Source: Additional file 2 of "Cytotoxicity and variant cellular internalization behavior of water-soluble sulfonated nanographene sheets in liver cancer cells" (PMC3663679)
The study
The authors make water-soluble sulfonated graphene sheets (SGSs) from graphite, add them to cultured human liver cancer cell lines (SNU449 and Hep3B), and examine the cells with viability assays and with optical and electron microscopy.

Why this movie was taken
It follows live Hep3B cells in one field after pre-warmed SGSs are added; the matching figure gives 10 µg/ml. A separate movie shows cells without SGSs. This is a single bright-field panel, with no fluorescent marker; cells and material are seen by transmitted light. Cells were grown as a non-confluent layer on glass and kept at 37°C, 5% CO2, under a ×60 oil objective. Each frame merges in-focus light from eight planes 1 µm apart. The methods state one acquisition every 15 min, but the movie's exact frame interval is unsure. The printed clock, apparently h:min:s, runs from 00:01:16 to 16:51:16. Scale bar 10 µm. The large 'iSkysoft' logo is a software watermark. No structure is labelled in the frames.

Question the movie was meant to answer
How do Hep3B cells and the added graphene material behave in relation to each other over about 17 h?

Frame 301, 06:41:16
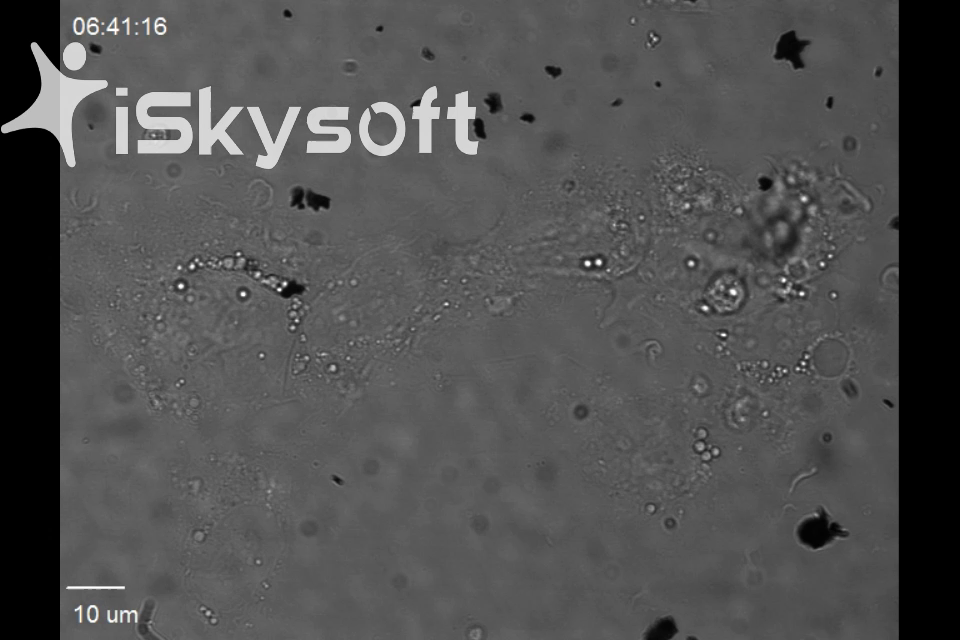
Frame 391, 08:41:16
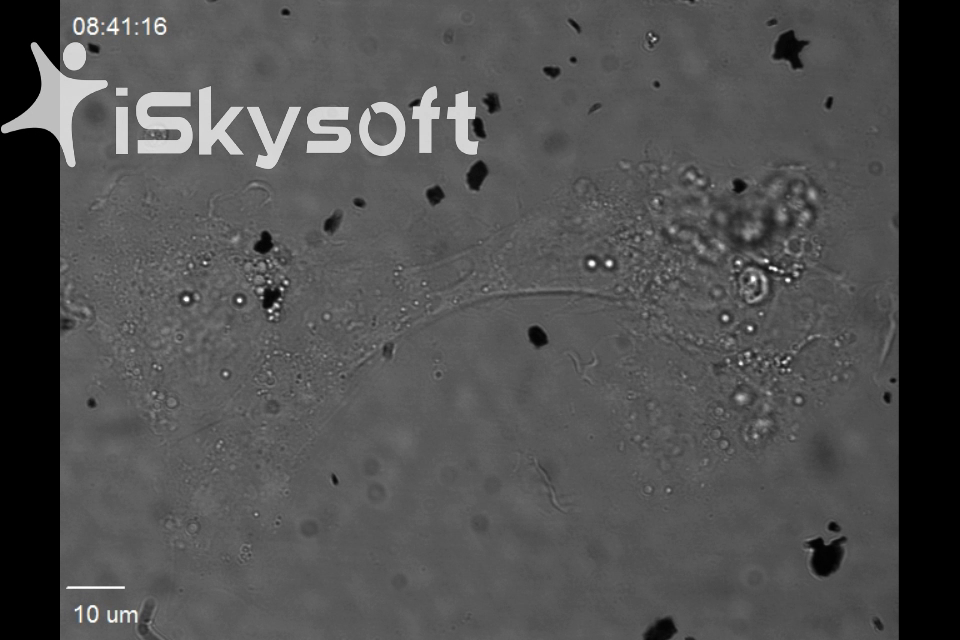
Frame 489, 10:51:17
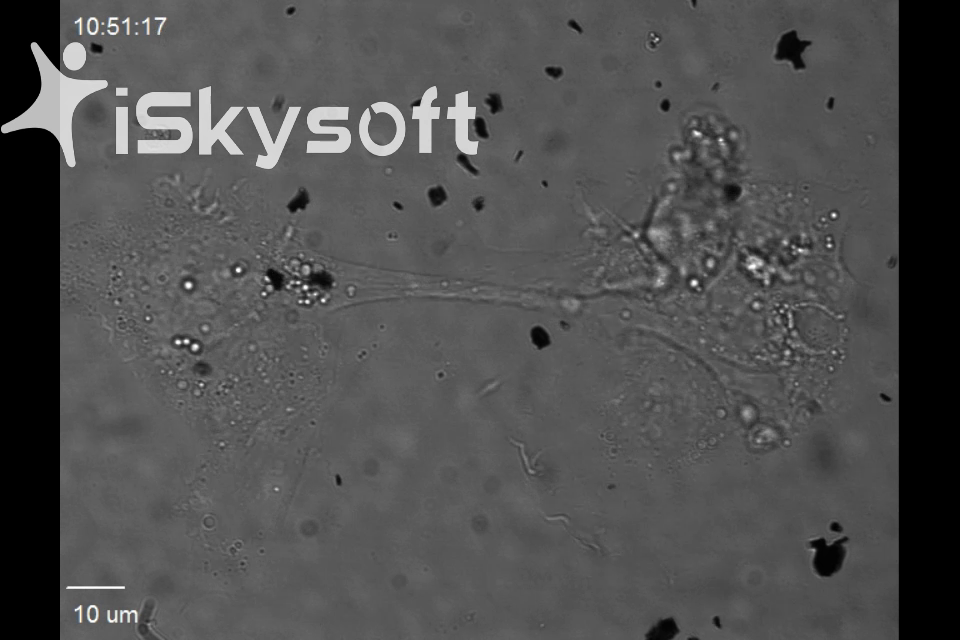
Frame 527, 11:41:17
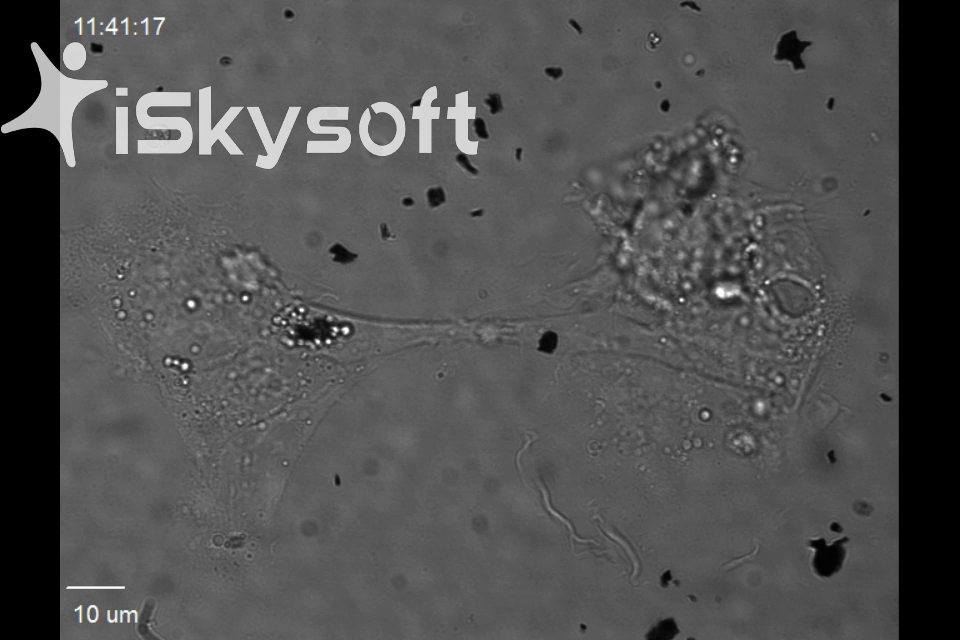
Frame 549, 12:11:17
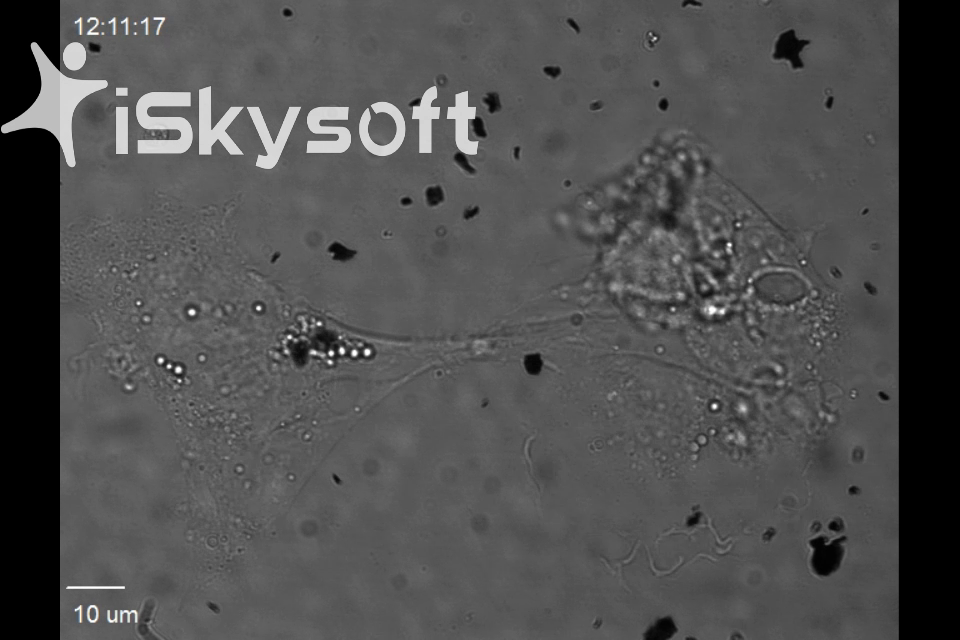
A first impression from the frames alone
A carbon pair fixed for over four hours breaks up at the cell margin, and one piece apparently joins the cell's droplets. Frames: two SGS pieces sit still just outside the margin from about 03:21 to 07:41. The pair is split by 08:11, and an aggregate then appears at the droplet cluster, stays with it and later travels with it. Inference: the cell edge may have detached carbon from the glass and pulled it inward. That would be active gathering rather than passive settling, and would explain how the second of the two cell-associated aggregates was acquired. Identity across the break-up is inferred from shape and position.

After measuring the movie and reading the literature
Cell edge may lift settled carbon flakes
Two carbon flakes lay still beside one liver cancer cell for over four hours, then tipped up and separated as the cell's edge became active next to them; one piece then apparently joined the cell and the other turned over and stayed outside, but whether the cell caused this was not tested.

This is one event beside one cell, and its cause was not tested: the movie has no membrane label, inhibitor or separate z planes, and only four images cover the break-up.

What is seen. Two carbon flakes rest beside the left-hand cell from 03:21 to 07:41. At 07:31-07:41 movement around them rises above its level of the previous three hours and ruffles lie close to the left flake. At 07:51 both flakes are narrowed, as a tipped flake would be. By 08:11 one large piece lies at the cell's droplets and one outside. The first stays with the cell, is among droplets by 09:41, and meets the older aggregate at 11:21. It is the particle the authors mark in blue from 10 h.

Which flake went where. The outer piece is the right member turned over: its outline fits as a mirror image in all 35 later images. The captured piece is probably the left member, but its shape match is no better than the best unrelated comparison (0.88 each), so arrival from the medium remains about one in four.

Did the cell do it? All three resting flakes that were freed, this pair and one under the cell bridge, left as local activity rose, and eight of eight flakes settled to the end of the movie at mostly quiet sites stayed. Several results speak against a simple rule. The bridge flake endured strong activity for about an hour before moving, and the pair ignored similar activity at 03:41-03:51. The escaped flake later swings about one spot in 14 of 34 intervals, some with little cell activity, and another off-cell flake also turns. A large flake at lower right shifted three times for unclear reasons. Loose flakes can therefore move without obvious cell force. I put cell-driven detachment at 0.55 and flow or collision at 0.35. 'Active gathering' is not supported: of three freed flakes one was kept, one turned over and one lost. Inside or on top cannot be told.

The paper reports attachment and uptake from 10 h, not this earlier history. Cells finding and taking up microdiamonds from the dish is the nearest known result; bead clearing and lamellipodial lifting of bacteria are also known. What remains new is small: graphite flakes, a pair separating after hours, one turned over. Faster imaging with a membrane label would decide it.

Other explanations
1. Flow, vibration or a sinking particle freed a loosely held pair (0.35, raised). For: an extra flake is beside the pair at 07:51; the outer flake and (472,214) turn off the cell without strong local cell activity. Against: 4 h without movement; other flakes fixed at the same moment; coincidence with ruffles.
2. The captured piece arrived from the medium and the left member left as the 57 px rod at 08:01 (0.25; concerns identity, so it can combine with either cause). For: three objects at 08:01; weak shape link. Against: sharp and dark within 10 min and about 40 px of the pair; similar area to the second flake of 03:11; small passing pieces (50 px at 07:51, 51 px at 08:31) could be the rod.
3. Drift, focus or splice artefact (<0.03): excluded by fixed flakes and clock.
4. Settling alone onto the cell: does not explain the break-up (0.05).

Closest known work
Nearest: PMC10937934 (opened): cells find microdiamonds on the dish with protrusions, take them up by lamellipodia and carry them inward; 15-min images. What is left as new: graphite flakes, a resting pair separating, one turned over. These are details of one event.
PMC5691206 (opened): migrating cells clear and internalise substrate microparticles; beads, aggregates of cells.
PMC3791455 (opened): macrophage lamellipodia push under and lift surface-bound bacteria; mechanism tested there, not here.
PMC3734190 (opened): graphene platelets on and in Hep G2; passages read are fixed-cell electron microscopy.
PMC2518865 (listing only): particles move along actin-rich protrusions.

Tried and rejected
My earlier statement that the escaped flake lay fixed once the cell edge withdrew: wrong, it swings in place. My earlier statement that flakes away from cells do not move: too broad; (472,214) turns and the large lower-right flake shifted three times. Foreshortening match for the left member: non-discriminating. Area conservation: consistent but weak, since many flakes are about 300 px. Frame-by-frame inspection: only repeats between 10-min images. Searches for graphene picked up live from glass and for phagokinetic tracks gave nothing closer.

